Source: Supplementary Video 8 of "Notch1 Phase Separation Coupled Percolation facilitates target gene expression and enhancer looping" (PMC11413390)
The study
The authors use a light-controlled Notch1 construct (OptoNotch) in cultured human cells. Blue light triggers a protease that releases the Notch1 intracellular domain (N1ICD) from the plasma membrane. They study how N1ICD behaves in the nucleus and which parts of the protein matter.

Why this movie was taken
It is a photobleaching (FRAP) experiment on a truncated form, ΔAnkyrin-N1ICD (residues 2170-2555), which keeps the disordered C-terminal tail but lacks the ankyrin repeats through which N1ICD binds its DNA-binding partner RBPJ. The cells are live, probably HEK293 (the legend for this experiment does not name the line). Single greyscale panel, spinning disc confocal; the signal is the mEmerald green fluorescent tag on ΔAnkyrin-N1ICD. The yellow circle marks the bleached area. The printed clock runs from 0 to about 5 min 4 s; the methods give one image every 2 s after bleaching. It is not stated whether the first frame precedes the bleach. Scale bar 10 µm.

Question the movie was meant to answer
How does the fluorescence inside the circled area behave over time around photobleaching, compared with the rest of the cell?

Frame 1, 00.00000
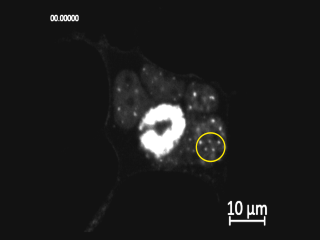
The mEmerald-tagged ΔAnkyrin-N1ICD has already reached the nuclei, where it fills the nucleoplasm dimly and gathers into small bright puncta. Four rounded compartments, some with dark, nucleolus-like holes, lie around a saturated C-shaped mass. A single faint outline with thin processes seems to enclose them all, so this may be one multinucleate cell, though tightly packed neighbours are possible. The central mass is probably construct held in a juxtanuclear Golgi or other secretory compartment, or overexpressed protein that has aggregated; no organelle marker distinguishes these. The faint signal along the cell edge fits some construct remaining at the plasma membrane.

Normally, released N1ICD enters the nucleus and binds RBPJ at two sites, tightly through its RAM region and more weakly through its ankyrin repeats [PMC3410904]. By its residue numbers this fragment lacks both, so its puncta presumably depend on the disordered tail or on partners other than RBPJ. Bleaching asks whether the molecules in them exchange: unbleached protein arriving from the surrounding nucleoplasm would restore signal, whereas a trapped population would stay dark.

The circle covers part of one nucleus and holds about five clear puncta above a diffuse pool, comparable to those just outside it. The area therefore looks unbleached, and this frame probably serves as the pre-bleach reference.

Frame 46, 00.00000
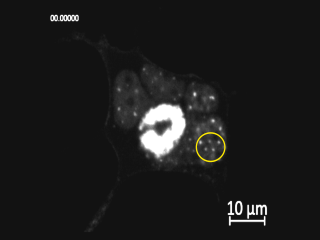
The system has not moved on: the clock still reads zero, and every ΔAnkyrin-N1ICD punctum, the diffuse nuclear pool and the bright central mass keep the same position and brightness. This is one time point held on screen, so it says nothing about how stable the puncta are. The bleach is not yet visible, which fits the earlier reading of this image as the pre-bleach reference.

The layout does show what could feed a recovery. The circled nucleus extends beyond the target on several sides, and its uncircled part holds both diffuse construct and further puncta. If the construct is mobile, this pool in the same nucleus would probably be the quickest source of fluorescent molecules, since supply from the cytoplasm must cross the nuclear envelope. The other three nuclei can serve as comparisons for general fading during imaging.

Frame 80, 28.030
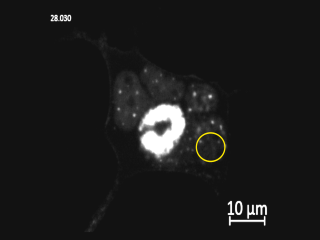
The bleach has now hit the circled part of the nucleus, confirming the earlier image as the pre-bleach reference. In the first image after it, at 12 s, the diffuse ΔAnkyrin-N1ICD there is almost gone, as are the two puncta deepest in the circle. Two puncta near the rim survive in part: the one toward the central mass keeps nearly half its brightness above the haze and the opposite one about a quarter, so they were incompletely bleached and their presence does not yet show exchange.

The diffuse pool refills first and fast, climbing to over 40% of its starting level by 28 s, whereas the puncta stay faint. A large mobile fraction must therefore be entering from unbleached regions.

The diffuse signal elsewhere in the same nucleus drops at once by over 40%, and the cytoplasm beside it by nearly as much, while the other three nuclei and the central mass stay bright. Stray bleaching light, or mobile molecules passing through the circle during the bleach, could explain this; general fading could not. The supply left for recovery is therefore already depleted.

In the neighbouring nucleus, an elongated, paired punctum becomes one round spot, possibly by fusion or by one moving behind the other.

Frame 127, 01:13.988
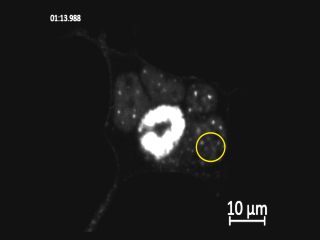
ΔAnkyrin-N1ICD puncta are now refilling deep inside the bleached region, so at least part of the protein in them exchanges with an unbleached pool. The two deepest puncta, nearly dark at 12 s, have reappeared at their old sites by 74 s with roughly 30% of their original brightness above the haze; two others, including the far rim punctum, also gain. The rim punctum facing the central mass, which kept much of its signal through the bleach, scarcely rises above its surroundings and is weak evidence for exchange. Puncta moving into focus could contribute.

The diffuse pool reaches about 60% of its starting level, ahead of the puncta. This order, haze first and puncta over tens of seconds, suggests that binding within the assemblies slows their turnover.

The small neighbouring nucleus loses about a tenth of its diffuse signal in this interval, while the leftmost and upper nuclei hold steady. Construct may be passing from it to the bleached nucleus, although tilting out of focus could also dim it. Its round spot elongates and rounds again, which weakens the case for fusion.

In the leftmost nucleus, two upper puncta dim while lower ones persist. Such uneven change probably reflects puncta moving through the focal plane, though local loss of protein is possible.

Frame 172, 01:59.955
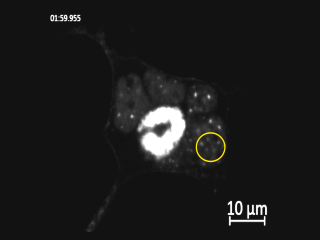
The puncta in the bleached region continue to take up unbleached ΔAnkyrin-N1ICD, but only slowly. The rim punctum facing the central mass changes little after 74 s, while those deeper in the circle become somewhat easier to see, so about five are present by 120 s. They match the pre-bleach arrangement, which favours exchange into persistent assemblies over arrival of puncta from elsewhere.

The diffuse pool gains little and settles at under two-thirds of its starting level. This is now the same fraction of the signal in the uncircled part of the nucleus as before the bleach, so the haze has largely equilibrated and a depleted supply accounts for its shortfall. The puncta still lag behind the haze, so slow exchange within them also matters.

In the unbleached part of the same nucleus, the punctum just outside the circle fades. Puncta also fade in nuclei that were not bleached: one of the upper pair in the leftmost nucleus blurs into haze by about 90 s, the other flickers and is weak by 120 s, and one at the edge of the upper nucleus is lost. Focal drift or puncta movement probably contributes, since the leftmost and upper nuclei keep their diffuse signal. The two bright puncta in the neighbouring nucleus persist, arguing against general dissolution, even as its diffuse signal continues to fall.

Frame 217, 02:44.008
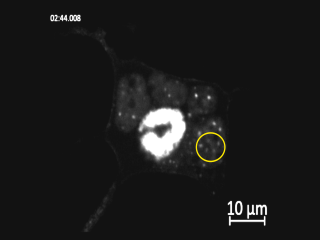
ΔAnkyrin-N1ICD recovery in the bleached region has slowed strongly. About five puncta keep roughly their arrangement through 164 s, each gaining only a little, and the diffuse pool is almost flat. The haze already matches what the rest of this nucleus can supply; the puncta remain dimmer than before the bleach, probably because this pool is depleted and because some of their molecules exchange slowly.

The small neighbouring nucleus has by now lost about a third of its diffuse signal, while the leftmost and upper nuclei have lost none. Since the combined signal of this nucleus and the bleached one stays level after the bleach, construct may be redistributing between them, although a smaller visible cross-section suggests that tilting also contributes.

Just outside the circle, on the side toward the central mass, a blurred punctum becomes compact and bright by about 142 s, then shifts by about 1 µm, and the nearest punctum inside the circle shifts the same way. In the unbleached upper nucleus, a second punctum emerges beside the first and becomes the brighter of the two, while that nucleus shifts and its outline changes. Nuclear movement probably carries puncta through the focal plane, although new condensation is possible. This weakens the idea that sharing a depleted pool caused the fading just outside the circle, and means small brightness changes in single puncta need not report exchange.

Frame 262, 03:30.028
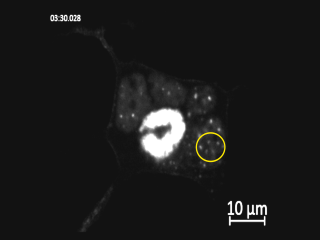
ΔAnkyrin-N1ICD in the bleached region still creeps upward. The same roughly five puncta keep their arrangement through 210 s and most brighten slightly, most clearly the one near the rim facing the central mass, while the diffuse pool gains little. A slow rise in puncta under a nearly flat haze fits continuing exchange within the assemblies, although movement into better focus could also brighten them. Assemblies that hold their arrangement for minutes fit a fairly fixed nuclear framework, perhaps chromatin or a nuclear body, although nothing here labels one. Refilling remains incomplete, because of the depleted nuclear supply and probably a slowly exchanging fraction as well.

In the unbleached neighbouring nucleus, the bright punctum nearer the central mass stays compact until about 194 s, then stretches and dims by 202 s, while its partner stays bright. It may be deforming, separating into two closely spaced assemblies or tilting through the focal plane. Such shape changes make the earlier apparent fusion in this nucleus less certain. The punctum just outside the circle toward the central mass blurs again for a time, supporting movement through focus rather than new condensation there.

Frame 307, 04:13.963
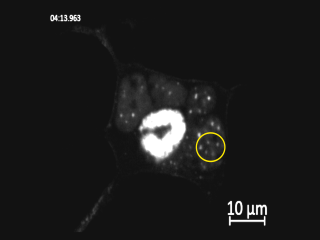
ΔAnkyrin-N1ICD in the bleached region is close to its plateau: the same roughly five puncta keep their arrangement from 210 to 254 s, and they and the diffuse pool gain only marginally. Most puncta now stand at about half to three-quarters of their original brightness above the haze, and the haze itself at about 70%. Whatever could exchange quickly has probably done so, and much of the remaining shortfall is what a depleted nuclear pool would give, leaving room for a smaller, slowly exchanging fraction.

Elsewhere, puncta come and go in ways that point to nuclear movement through the focal plane. Just outside the circle, the blurred punctum facing the central mass sharpens again and becomes much brighter by about 240–250 s. By 246 s extra puncta become visible in the unbleached leftmost nucleus, including one near its top where the upper pair had faded, so that earlier fading need not mean local loss of protein. In the neighbouring nucleus, the stretched punctum looks rounder near 232 s, then elongates again; this reversibility favours tilting or two adjacent assemblies over fusion or lasting division.

Diffuse signal holds steady in all three unbleached nuclei over this interval. The small neighbour stays about a third below its starting level, whereas the leftmost and upper nuclei have not faded, so imaging bleaching is too slight to hide much late recovery.

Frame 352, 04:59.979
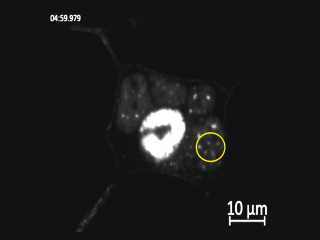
ΔAnkyrin-N1ICD in the bleached region ends near the same partial plateau: the roughly five puncta hold their arrangement to 300 s, with no clear gain in them or in the diffuse pool. The haze stays in line with the rest of this depleted nucleus; for the puncta, a slowly exchanging fraction cannot be excluded.

The clearest change is in the unbleached part of the same nucleus. Two bright puncta beyond the circle, about 2 µm apart at 254 s, draw together from about 265–270 s and touch by about 280–284 s. Near 285 s they look like one compact spot, but two lobes can be seen again within 10 s, and they form an irregular, lobed body at 300 s. Condensates with liquid character can coalesce, but the return of two lobes favours puncta that touch or overlap at different depths over completed fusion; slow fusion remains possible. Their approach also shows that puncta here are not all fixed in place, so the fairly rigid framework suggested earlier may apply only to those in the circle.

In the unbleached upper nucleus, the brightest punctum fades within about 8–16 s, probably by leaving focus.

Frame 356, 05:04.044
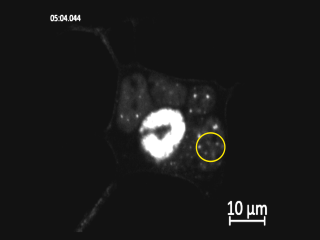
ΔAnkyrin-N1ICD recovery ends on its partial plateau, with the puncta in the bleached region keeping their arrangement. The one nearest the middle of the circle is fainter in the last frame, too brief a change to separate from focus. Over the whole movie, signal returned first to the diffuse pool, largely within the first minute, and more slowly to persistent puncta, which kept gaining for three to four minutes. The circled area ends at about 70% of its starting brightness. The haze stays low because this nucleus lost much of its fluorescent pool; the puncta may also hold a slowly exchanging fraction. The fragment can therefore remain in exchanging assemblies without the ankyrin repeats.

In the neighbouring nucleus, the elongated punctum becomes round and compact within about 2 s. A small liquid condensate could relax that quickly, but this one has rounded and stretched before, so tilting or one of two assemblies leaving focus remains more likely. The joined puncta beyond the circle are still lobed about 20 s after touching, so full coalescence is not shown.

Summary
ΔAnkyrin-N1ICD keeps Notch1's disordered tail but lacks the ankyrin repeats and, by its residue numbers, the RAM region, which together bind RBPJ [PMC3410904]. Before the bleach (clock 0), it fills four nuclei diffusely and concentrates in small puncta. These nuclei surround a saturated juxtanuclear mass that probably holds unreleased or aggregated construct. By 12 s, bleaching part of one nucleus has removed nearly all diffuse signal there and most of the puncta, though two near the rim survive in part, and the rest of that nucleus loses over 40% of its diffuse signal. The haze returns first, to over 40% of its starting level by 28 s and about 60% by 74 s. Puncta follow more slowly at their old sites: about five are visible by 120 s, and they gain slightly until about 240 s. The circled area ends at about 70% of its starting brightness. The puncta therefore seem to persist and exchange some of their molecules with the nucleoplasm. The fragment can thus stay in exchanging assemblies without the ankyrin repeats, although other partners may help. Elsewhere, puncta sharpen, fade and shift as the nuclei move, probably through the focal plane.

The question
Fluorescence in the circle collapses (0 versus 12 s), returns quickly in the diffuse pool (12–74 s) and slowly in puncta (28–240 s), then stays at a partial plateau. The leftmost and upper nuclei show no collapse and keep their diffuse signal throughout, so imaging bleaching is slight. The small neighbouring nucleus is different: its diffuse signal falls by about a third, mostly between 25 and 165 s. By about 120 s the haze in the circle has regained its pre-bleach ratio to the rest of its nucleus, so depleted supply explains the incomplete recovery of the haze. It also explains part of the shortfall in the puncta. A slowly exchanging fraction there remains possible: one bright unbleached punctum in the same nucleus loses little signal even though its surrounding haze is depleted. Focus changes, incomplete bleaching at the rim and a display that clips low signal prevent a reliable half-time or mobile fraction.

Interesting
1. Two puncta beyond the circle, in the bleached nucleus, draw together from about 265–270 s and touch by about 280–284 s. They look like one spot near 285 s, yet show two lobes again within 10 s and remain lobed at 304 s. They may be overlapping in depth, attached to separate sites, or viscous condensates fusing slowly. Confidence in the approach is moderate to high and in fusion low. Rapid z-stacks, with half of a single punctum bleached, would test this.

2. The neighbouring nucleus fades while the bleached one refills, and their combined signal stays level after the bleach. The two may share a pool, through an out-of-plane bridge between lobes of one nucleus or through a common cytoplasm. The leftmost and upper nuclei do not fade, so they may belong to another cell or exchange too slowly to show it. Confidence in the selective loss is high; confidence in exchange is low to moderate, because the neighbour's cross-section also shrinks. Membrane and nuclear envelope labels, with repeated bleaching of one nucleus, would test this.

3. Small puncta lie between the mass and the bleached nucleus and below the mass, apparently in cytoplasm. They could be secretory or endosomal vesicles carrying membrane-tethered construct, or cytoplasmic aggregates. Confidence that they exist is fairly high; confidence in their identity is low. Nuclear envelope and vesicle markers, compared with and without blue light, would distinguish these.

